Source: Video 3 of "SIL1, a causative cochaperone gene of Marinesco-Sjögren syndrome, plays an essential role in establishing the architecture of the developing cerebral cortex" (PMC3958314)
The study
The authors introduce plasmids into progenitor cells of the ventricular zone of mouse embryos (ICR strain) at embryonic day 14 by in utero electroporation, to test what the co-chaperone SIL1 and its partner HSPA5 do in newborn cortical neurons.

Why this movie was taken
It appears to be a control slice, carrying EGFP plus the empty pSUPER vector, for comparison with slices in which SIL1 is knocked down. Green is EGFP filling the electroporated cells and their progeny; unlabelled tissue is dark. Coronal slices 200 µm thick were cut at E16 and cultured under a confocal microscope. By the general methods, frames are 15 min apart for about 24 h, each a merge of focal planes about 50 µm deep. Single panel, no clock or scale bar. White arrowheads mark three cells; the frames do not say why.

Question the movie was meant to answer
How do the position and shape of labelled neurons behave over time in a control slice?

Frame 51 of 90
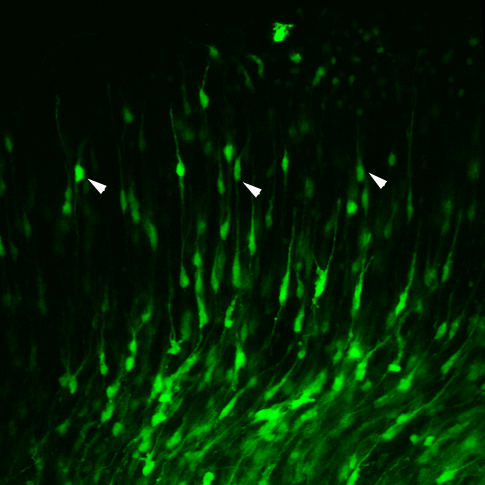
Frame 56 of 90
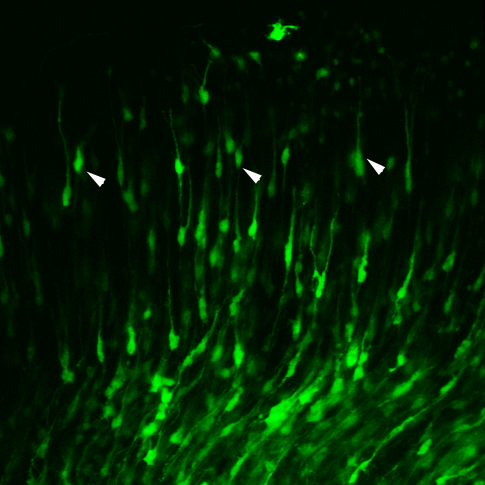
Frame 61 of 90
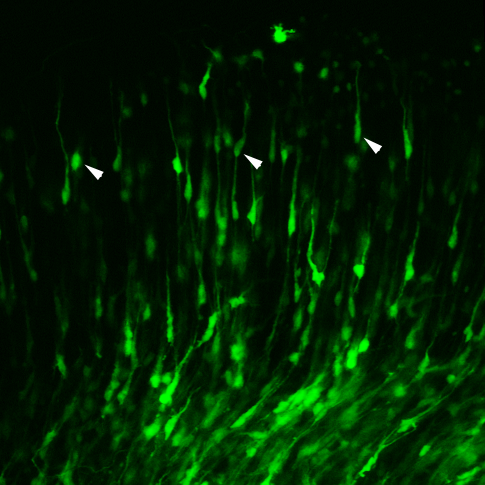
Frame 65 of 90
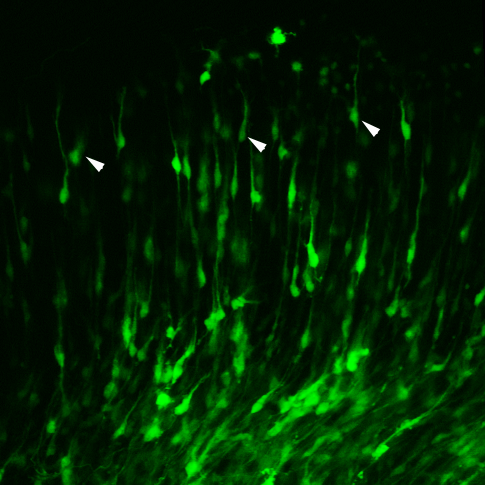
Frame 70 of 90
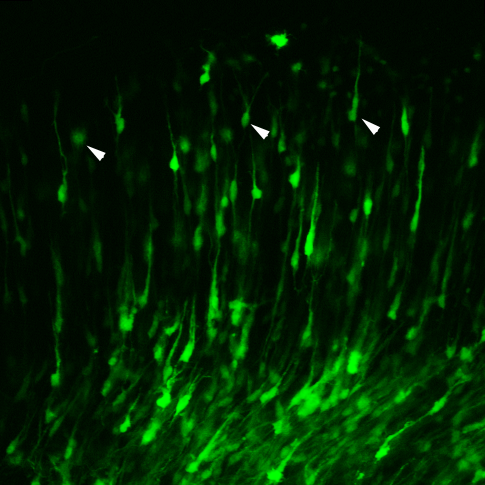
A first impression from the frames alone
Successive neurons fork at the same place in the tissue, and two take different arms. Seen: the branched neuron holds its soma here below two leading processes (about 49-62), then moves into the inner arm (64-65). After it leaves, fine branched filaments of a follower occupy nearly the same spot (64-70). A later neuron sits there with a tufted and then V-shaped front (77-83) and moves into the right arm (83-90). In the last frames another follower compacts at the fork while the neuron ahead trails back to it. The notes treat these as separate branching events, but the fork point stays almost fixed while its occupants change. Inference: the branch point may belong to the scaffold rather than to each neuron, for example a split radial glial fibre, two crossing fibres, a vessel, or a process left by the leader. Branch choice would then be partly a route choice at a fixed junction. Known work has neurons climbing radial glia; no glia are labelled here. Overlap in the merged 50 µm depth is the main alternative, since the left arm may be the leader's own trailing process.

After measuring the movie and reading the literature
Two migrating neurons fork near one spot
At one site in one control mouse cortex slice, one young neuron forked and climbed the left arm, and about five hours later a second forked near the same spot and climbed the right arm, but the later junction is partly the first neuron's tail and another neuron passed between them with no clear fork, so a fixed branch in the tissue is not shown.

Newborn cortical neurons climb towards the brain surface behind a leading process that can branch. The first reader proposed that one fork in this control slice belongs to the tissue. The tests that would decide this (single z-planes, labelled glia or vessels, many forks) cannot be run on this movie, and the path-matching test that could be run was not significant.

What is seen is one site, with two clear forks among four neurons using it. Neuron A holds its soma under a V at about frames 50-62, both arms continuous with one bright cell, then enters the left arm at 63-64 and leaves a branched nub. A dimmer follower passes on the left at 63-67 with no clear V. Neuron B sends a thin tip to the node at 67-72, shows a V at 74-78 and is in the right arm from 84. A last neuron compacts below the node at 88-90. At 15 min per frame the entries of A and B are about five hours apart.

A fork detector found no other place scoring in most frames of both windows, 50-62 and 80-90. But the windows were chosen afterwards, frames 84-90 score a Y made of trailing processes, B's own V at 74-78 scored only 0.066-0.097, and a one-window version preferred another spot.

Other measurements also weaken a fixed scaffold. The node shifts about 20 px down and 10 px left, only partly with the tissue, and B's apex begins about 20 px below and rides up with its soma. The late left arm is A's beaded tail. The right line is followed through the gap at y=235-245 but in only 2 of 10 frames beside the node. A's right path fits B's right arm, but displaced paths do as well 10% of the time. A dim body between the arms appears after A forked and fades before the end.

The best reading is two converging tracks, one lined by A's leftovers, with B using the stem and the other track. Contact, shared track and the cause of B's choice are untested; overlap in depth or an unlabelled glial junction remain possible. No other movie shows a second fork at one point; only sd5 was examined closely, and it shows one neuron with one arm along the tail of the cell ahead.

The paper passages and Fig 9 describe smooth bipolar control migration and no fork sites. Branched leading processes linked to sideways dispersion are known. What is left as new is a single case.

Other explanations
1) Projection overlap: processes at different depths only look like one junction. For: merged planes, many near-parallel threads, chance match 10-27%. Against: A's V is one continuous bright cell for 13 frames; B's rear process joins the bright node at 88-90. About 0.22.
2) Unlabelled scaffold junction (split, crossing or adjacent glial fibres, or a vessel). For: two somata exit by different arms; the place stands out in the two-window detector. Against: no scaffold is labelled; the visible threads can be neuronal; B's apex rides with its soma; one intervening follower shows no clear fork. About 0.17.
3) A round obstacle between the arms. A dim blurred body there rises from about 18 at frame 54 to 75 at 70 and falls to about 15 by 82. Against: A had both arms at 50-52 before it was visible and the last Y persists after it fades. About 0.04.
4) Independent chance branching in a dense field. Branched leading processes are ordinary; with one site this cannot be excluded. Against: no other peak passed both windows, a post hoc test. About 0.07.

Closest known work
Nearest opened: PMC7527468 (passages), a review: most bipolar migrating neurons in ferret, fewer in mouse, have branched leading processes, less parallel to radial fibres, that seem involved in lateral dispersion (citing Martinez-Martinez et al. 2019, not found in search, not read). Same: branched leading process in mouse, with a sideways outcome. Left as new: one case of two neurons forking close to one place hours apart and leaving by opposite arms. Not opened, seen only as titles and openings: PMC7822038 (radial glial basal process as guide); PMC1950908 (interneurons imaged with radial glia). No retrieved title or opening described repeated forking at one site, but the search covers titles and abstracts only.

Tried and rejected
Whole-field drift is biased by the migrating cells, so strips and nearby threads were used. The star-cell centroid failed as a landmark: the values jump, probably because the window also caught other bright objects. Row-shift drift estimates correlated weakly (0.1-0.8) and were not used. The single-window fork map did not single out the site. The detector barely sees B's own V at 74-78. The path-identity test was not significant. Template matching to decide whether other clips are crops of this slice was inconclusive, so independence of sd5 and sd7 is not established.

